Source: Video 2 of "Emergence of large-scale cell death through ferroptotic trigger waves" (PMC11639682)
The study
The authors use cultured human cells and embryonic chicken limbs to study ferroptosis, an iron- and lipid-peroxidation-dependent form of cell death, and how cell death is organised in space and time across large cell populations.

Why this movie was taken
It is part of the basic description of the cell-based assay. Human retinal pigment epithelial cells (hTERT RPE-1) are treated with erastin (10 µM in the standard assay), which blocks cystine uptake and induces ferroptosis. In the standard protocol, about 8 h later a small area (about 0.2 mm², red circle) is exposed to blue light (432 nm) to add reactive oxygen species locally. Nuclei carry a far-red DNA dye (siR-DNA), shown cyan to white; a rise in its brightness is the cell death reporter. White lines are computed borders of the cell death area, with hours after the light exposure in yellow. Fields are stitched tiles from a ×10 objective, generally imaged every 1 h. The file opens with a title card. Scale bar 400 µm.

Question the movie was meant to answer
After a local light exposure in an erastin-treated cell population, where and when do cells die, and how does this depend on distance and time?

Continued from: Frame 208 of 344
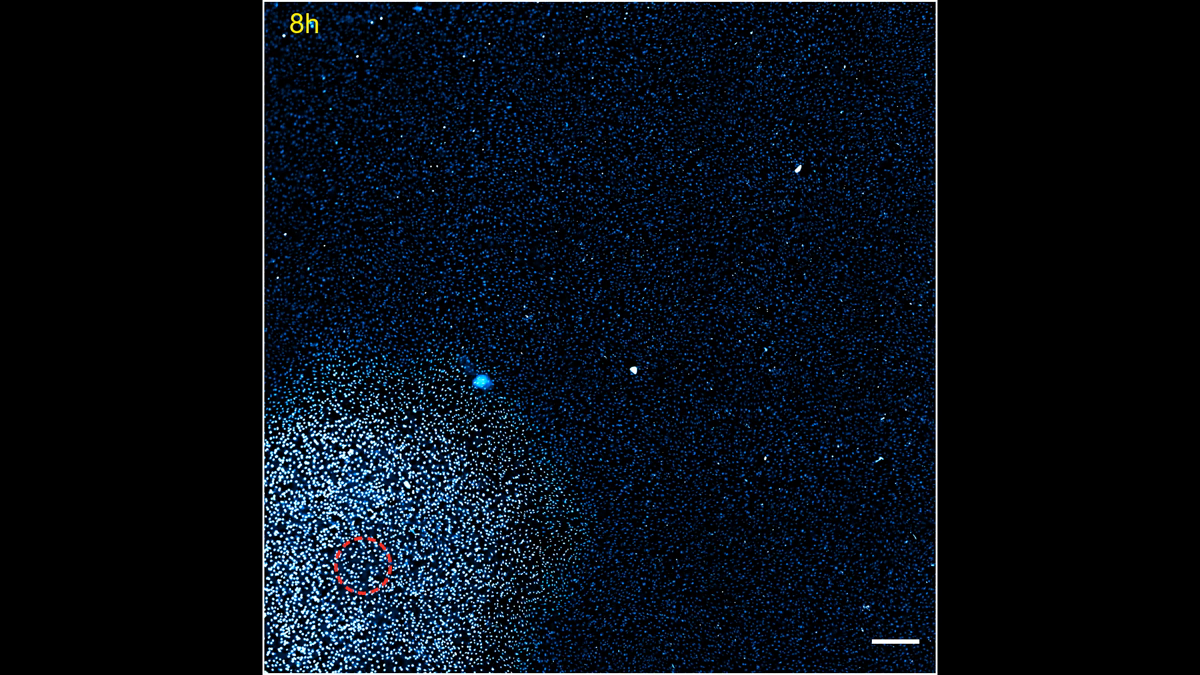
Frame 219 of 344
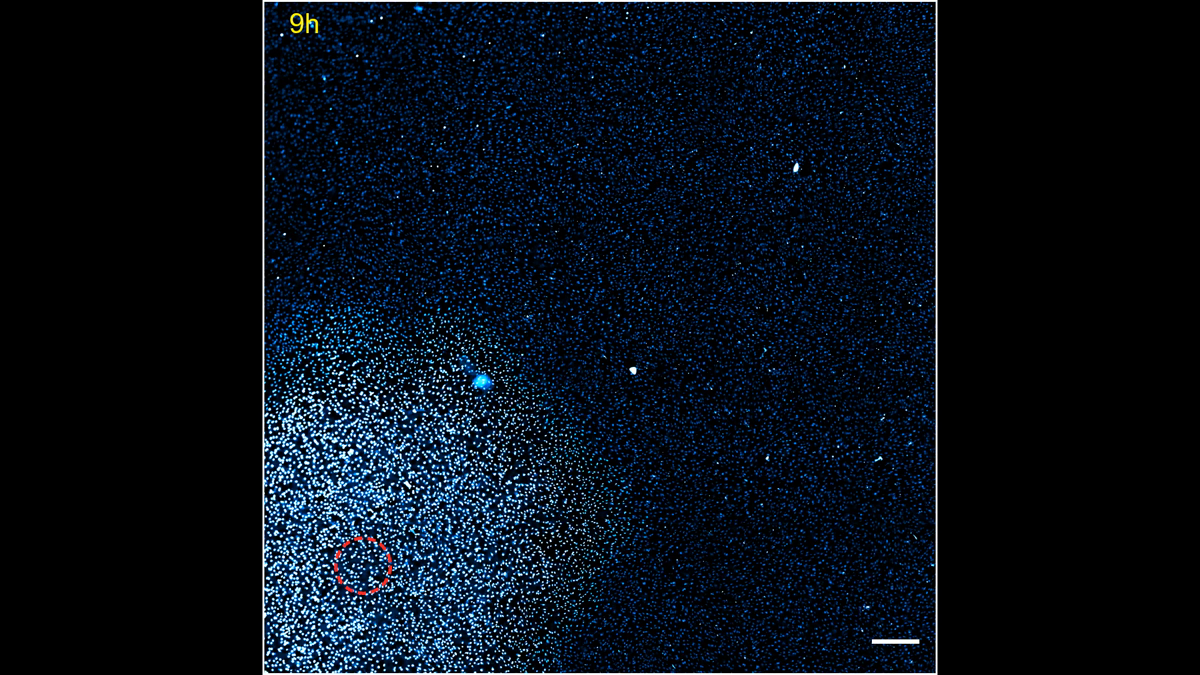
The death front is holding a steady pace through the RPE-1 sheet, now about 2.0–2.1 mm beyond the illuminated patch. The edge of siR-DNA brightening moved roughly 330 µm between 8 and 9 h, close to the average since 5 h, so my earlier hint of acceleration is not supported. The slower advance at 3–4 h may reflect the front's small radius. In other self-renewing waves, a tightly curved front spreads its signal over relatively more territory ahead and travels more slowly until it flattens. Delayed onset in the first cells could look similar.

The 8 h fringe has largely brightened and a new dim fringe lies outside it, so the signal still kills without fading, probably through renewed lipid peroxidation. Cells ahead remain dim despite about 17 h in erastin, if the standard protocol was used. Cystine starvation apparently leaves them vulnerable but alive, and the front's arrival sets when they die.

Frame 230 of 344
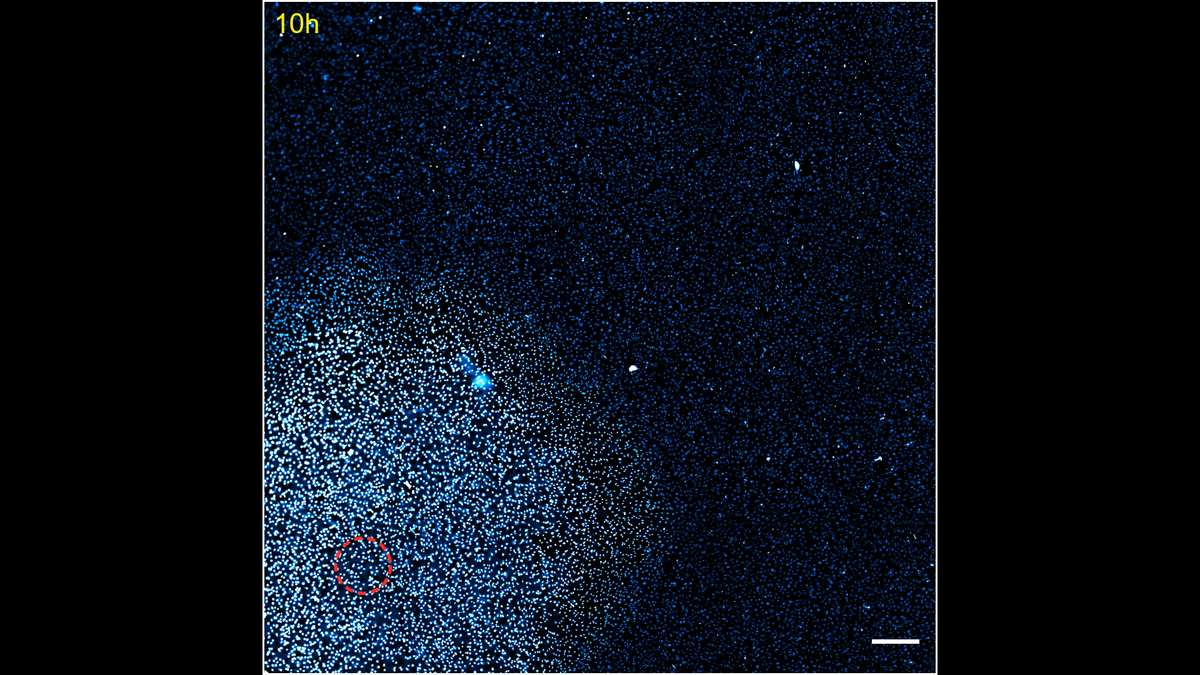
The death front is still crossing the RPE-1 sheet at a constant pace: between 9 and 10 h the edge of siR-DNA brightening moves about 330–370 µm, to roughly 2.3–2.4 mm beyond the patch. Simple diffusion from the patch would have added only about 100 µm. Former fringe nuclei toward the sparser part of the sheet are now strongly bright, so cells there die as fully as those near the light.

With nuclei spaced about 40–50 µm apart, the front passes one cell roughly every 8 min, yet a nucleus takes around two hours to brighten fully. Cells therefore probably pass the signal on well before nuclear death is complete, which fits a relay of reactive oxygen species and lipid peroxidation better than one waiting for corpses to release their contents. A signal reaching many cells ahead could loosen that inference.

The front is nearing some isolated bright nuclei, and their neighbours remain dim until it arrives.

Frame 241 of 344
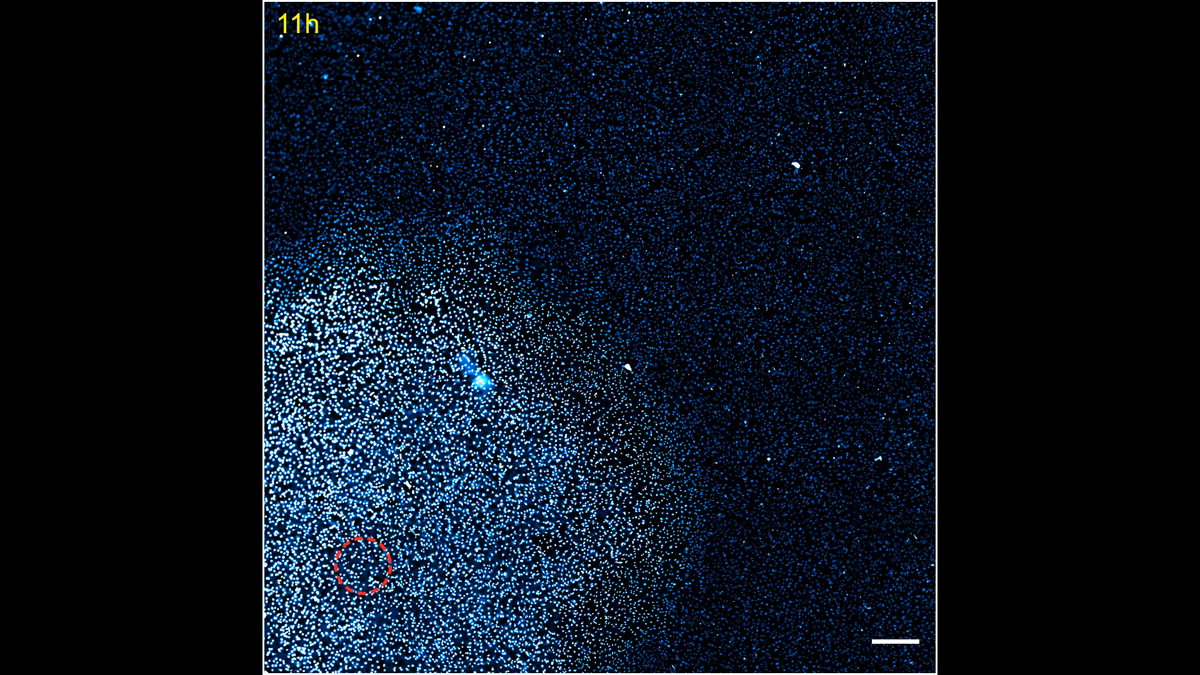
The death front is travelling through the RPE-1 sheet without spreading out. From 10 to 11 h the edge of siR-DNA brightening moves about 300–400 µm, to roughly 2.7 mm beyond the patch. The band of partly brightened nuclei is still about 500–600 µm deep toward the sparser region, within the range estimated at 7 h. A front spreading by diffusion alone would have broadened as well as slowed. A constant profile is what we expect if newly reached cells regenerate the signal, probably through lipid peroxidation, and then take the same time to die. The average since 5 h is a little over 5 µm per minute.

Nuclei look larger toward the sparser side, but softer focus there may account for part of this, and in the ground crossed so far their number per area differs by only a few percent. The truly sparse corner lies ahead, so the movie does not yet test whether crowding controls the front's speed. The front trails by several hundred micrometres along the opposite margin, although cells there are no less dense, so local sensitivity probably varies for other reasons. Cells ahead remain dim, with no independent zone starting.

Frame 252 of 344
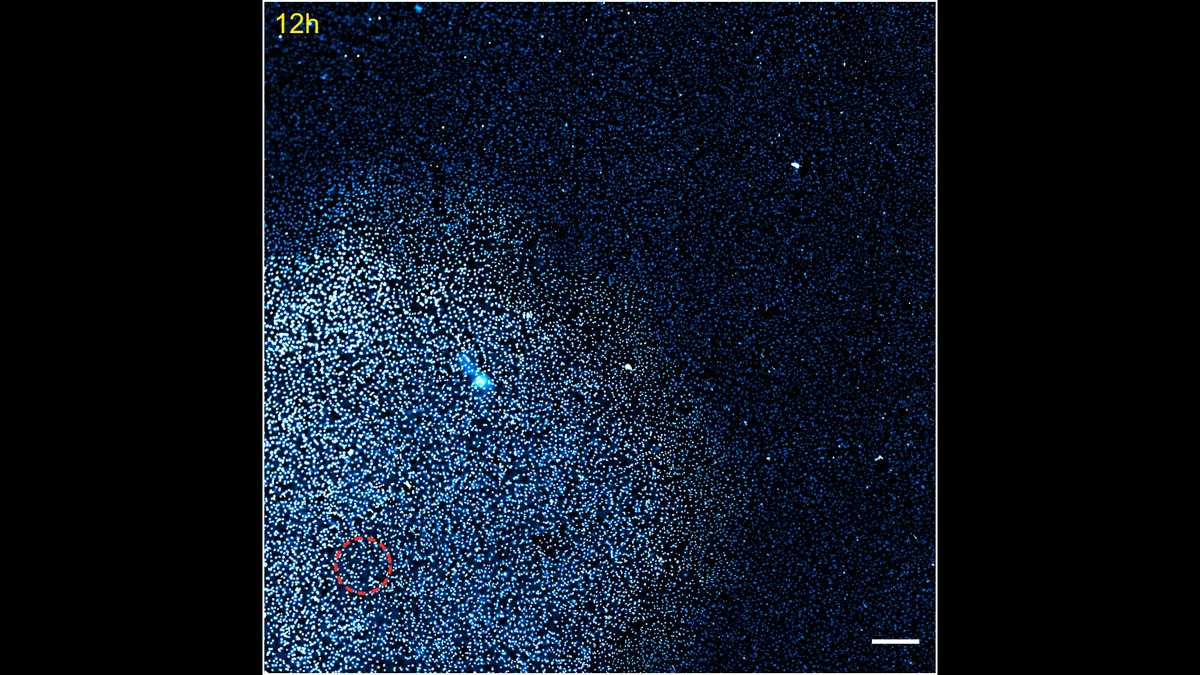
The death signal is moving outward through RPE-1 cells that are themselves almost stationary. Recognisable groups of nuclei behind the front keep their places while siR-DNA brightening passes beyond them, so migrating or drifting dying cells are not carrying death across the sheet. Between 11 and 12 h the edge advances about 300–400 µm, to roughly 3 mm beyond the patch, and most of the former fringe is now bright.

The front lies at about 2.8–3.1 mm along the diagonal and toward the sparser region, but trails by a few hundred micrometres along the nearby margin on the opposite side. This is a local dent and not a zone drawn out in one direction, as steady flow of medium carrying a toxic product would have made it. That argues for local transmission, probably short-range oxidative signalling renewed by lipid peroxidation in each cell. The picture cannot tell whether the messenger passes through medium or between touching membranes.

Cells ahead remain dim, and isolated bright nuclei still start no zones of their own.

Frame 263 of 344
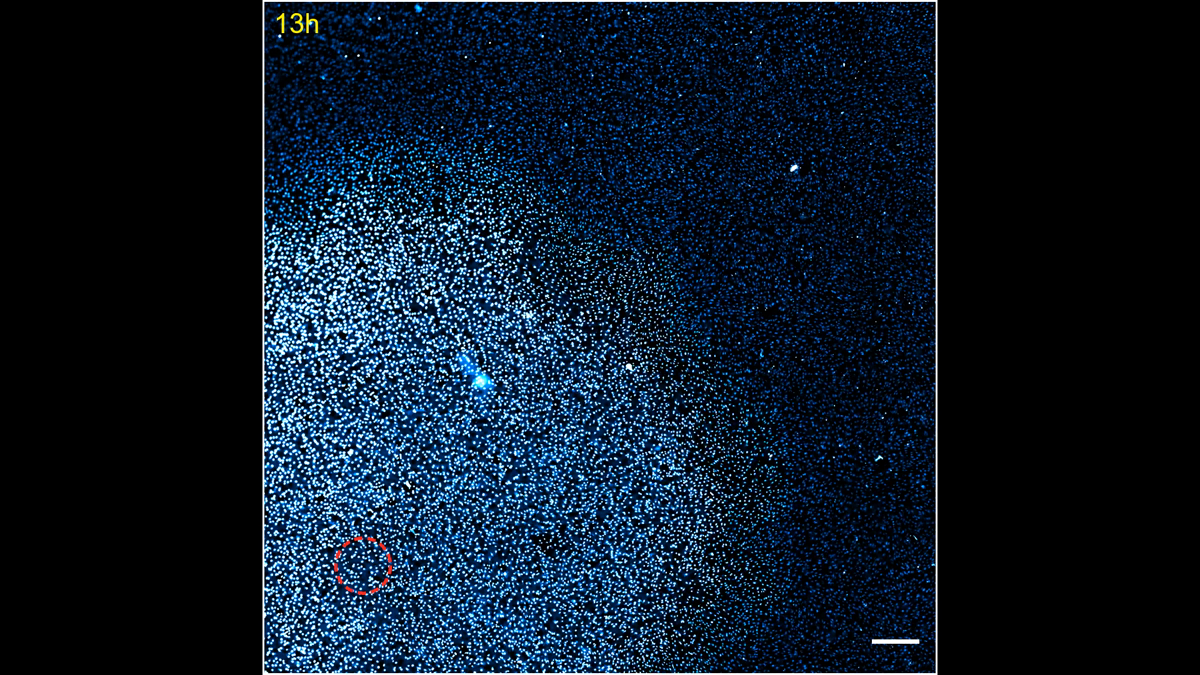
Each round of dying RPE-1 cells is recruiting a larger round, as expected if the death signal is amplified along the way and not supplied by the original source. Between 12 and 13 h the edge of siR-DNA brightening moves another 300–400 µm, to about 3.3–3.4 mm beyond the patch. Because the arc is now so long, the strip of newly affected sheet is about 2.7 mm², more than ten times the illuminated area and well over a thousand cells in one hour. A fixed quantity of toxin released at the patch would be diluted as it spread over this growing territory, whereas lipid peroxidation restarted in each cystine-starved cell can keep up.

The front is not perfectly round: along the near margin opposite the sparser side it still trails by about 400 µm, and cells there have only now begun to brighten. They are being reached late, not spared, perhaps because they are less sensitive. Cells ahead remain dim.

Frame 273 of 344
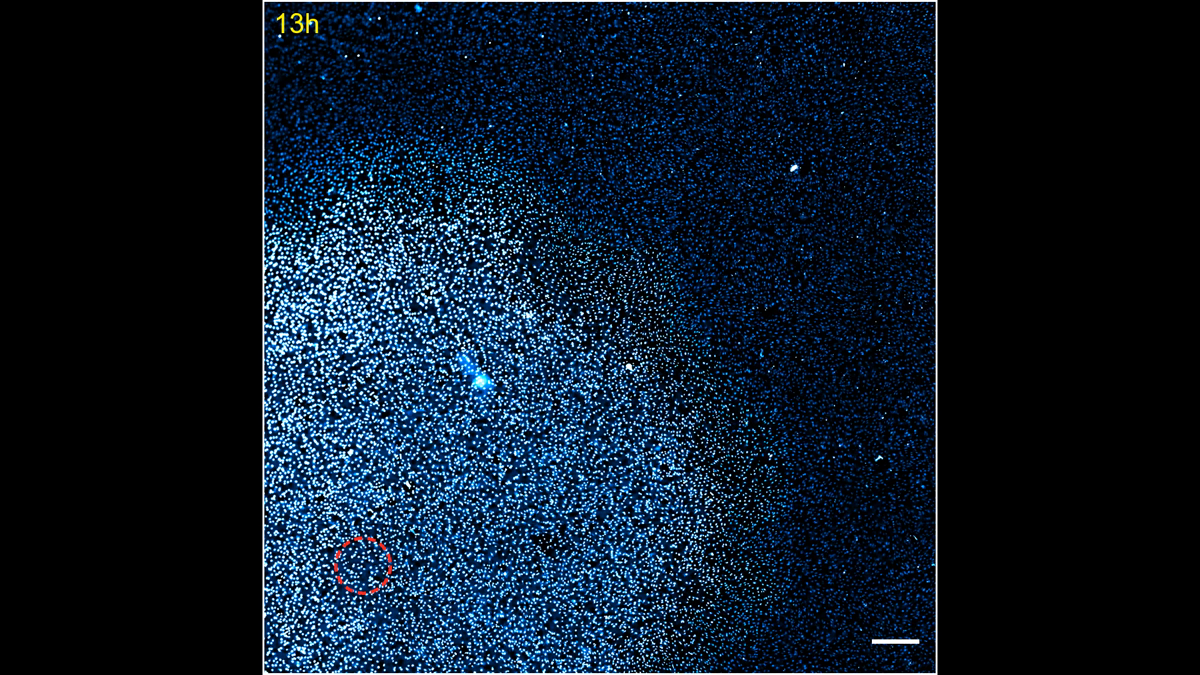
The RPE-1 population did not change over this interval: the clock stays at 13 h, and nuclei behind, within and ahead of the front keep the same positions and siR-DNA brightness. This is one moment held on screen, so the front has not stalled and the cells ahead have not become resistant.

The held moment does show every stage of dying side by side. Near the patch lie long-dead nuclei, then fully bright ones, then the partly brightened fringe about 3.3–3.4 mm out, and finally dim nuclei that still look alive. Because cells barely move and the front has kept a steady pace, distance from the patch works as a record of time since the death signal arrived. The far part of the sheet remains dim roughly 21 h into erastin, if the standard protocol was used, so cystine starvation alone still has not killed most of those cells.

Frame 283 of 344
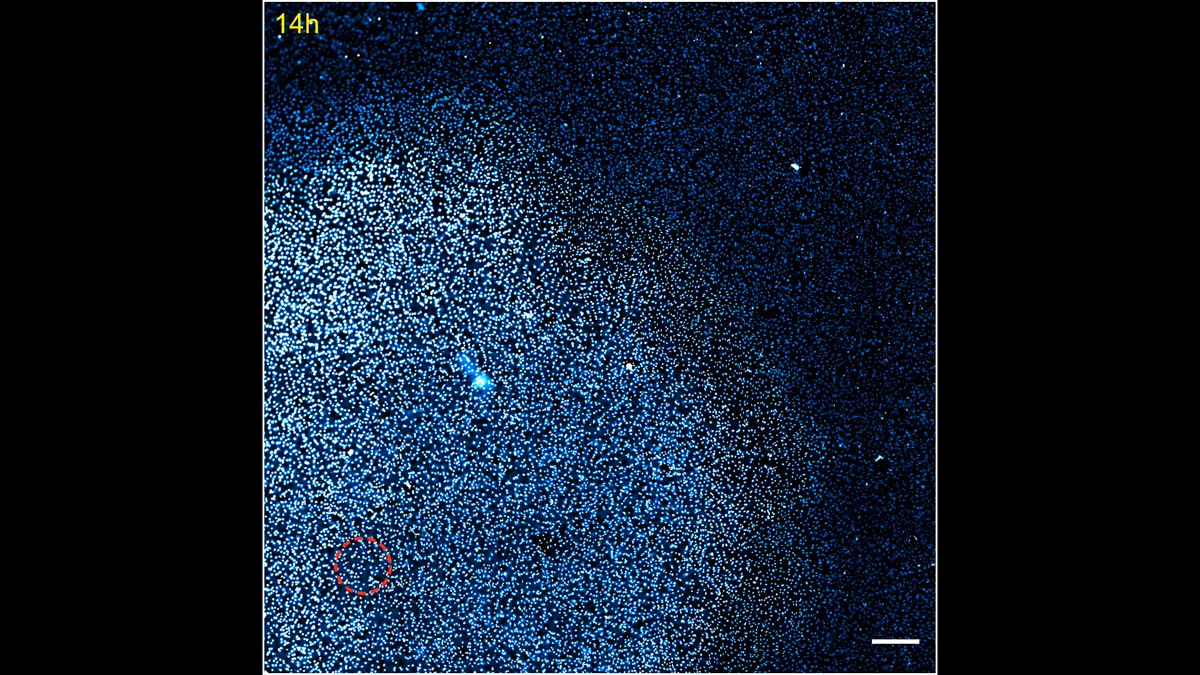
The ferroptotic front is still being renewed as it runs through RPE-1 cells that received no targeted light. Between 13 and 14 h the edge of siR-DNA brightening advances about 300 µm on the denser side and perhaps 400 µm toward the sparser region, to roughly 3.6–3.7 mm beyond the patch, and much of the former fringe is now fully bright.

Since 5 h the front has averaged about 320 µm per hour, or 5.4 µm per minute. Traced back at that speed, it would have left the patch at 2.5–3 h, about when the patch nuclei had become strongly bright. One lag at the start, probably peroxidation building up before nuclei visibly fail, could therefore explain much of the early timing, weakening my suggestion that curvature slowed the young front.

Cells along the near margin opposite the sparser side still trail by about 400 µm, so this local delay has not closed over the past two hours. Cells ahead remain dim.

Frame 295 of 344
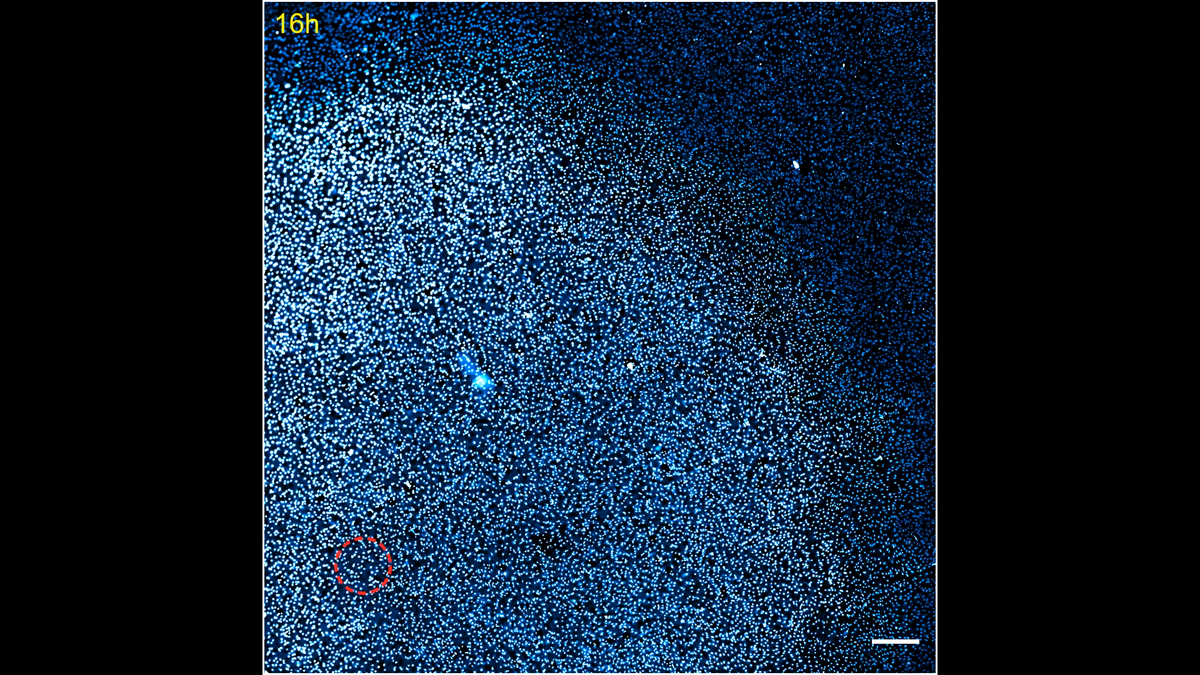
The death front has reached two far margins of the imaged RPE-1 sheet, about 4.4–4.6 mm beyond the illuminated patch, and still kills without weakening. From 14 to 16 h siR-DNA brightening advances roughly 700–900 µm, at or slightly above the earlier average. In most directions more of this gain seems to come in the second hour. Longer cystine starvation may be leaving cells closer to their threshold and easier to ignite. Overlap with erastin-driven death, or a second front from outside the field, could look the same, and one diffuse hourly step cannot separate these.

The trailing cells along the near margin opposite the sparser side have closed much of their gap. A front fed by neighbours can smooth itself this way, because lagging cells are exposed to dying cells on more than one side.

The corner opposite the patch is still largely dim, probably about 24 h into erastin, and a pocket of cells in the sparser corner has only partly brightened.

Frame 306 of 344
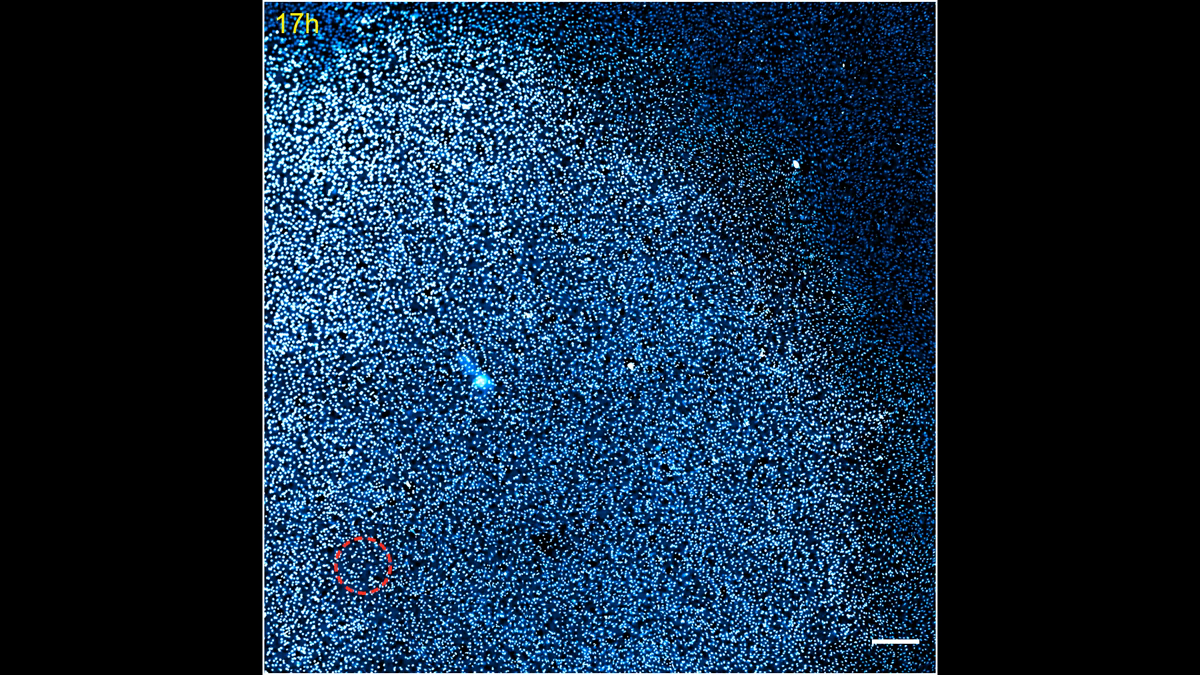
The death front is running into the last living part of the RPE-1 sheet, still at about its usual pace. Between 16 and 17 h, siR-DNA brightening advances roughly 300–450 µm along the diagonal, to about 4.6–4.8 mm beyond the patch, and the former fringe becomes strongly bright. This step does not strengthen the hint of late acceleration. The cells that remain dim, in the opposite corner, are still being consumed only from the patch side. That argues against a second front entering from there and against erastin killing them all at once, even at probably 25 h of treatment.

Most of the pocket in the sparser corner also brightens now, so its cells were at most delayed, not resistant. The delay is small, roughly half an hour relative to cells at a similar distance, and blurred focus in that corner may exaggerate it by spreading each nucleus's light. If it is real, wider gaps between cells or a locally stronger antioxidant reserve may have slowed ignition there.

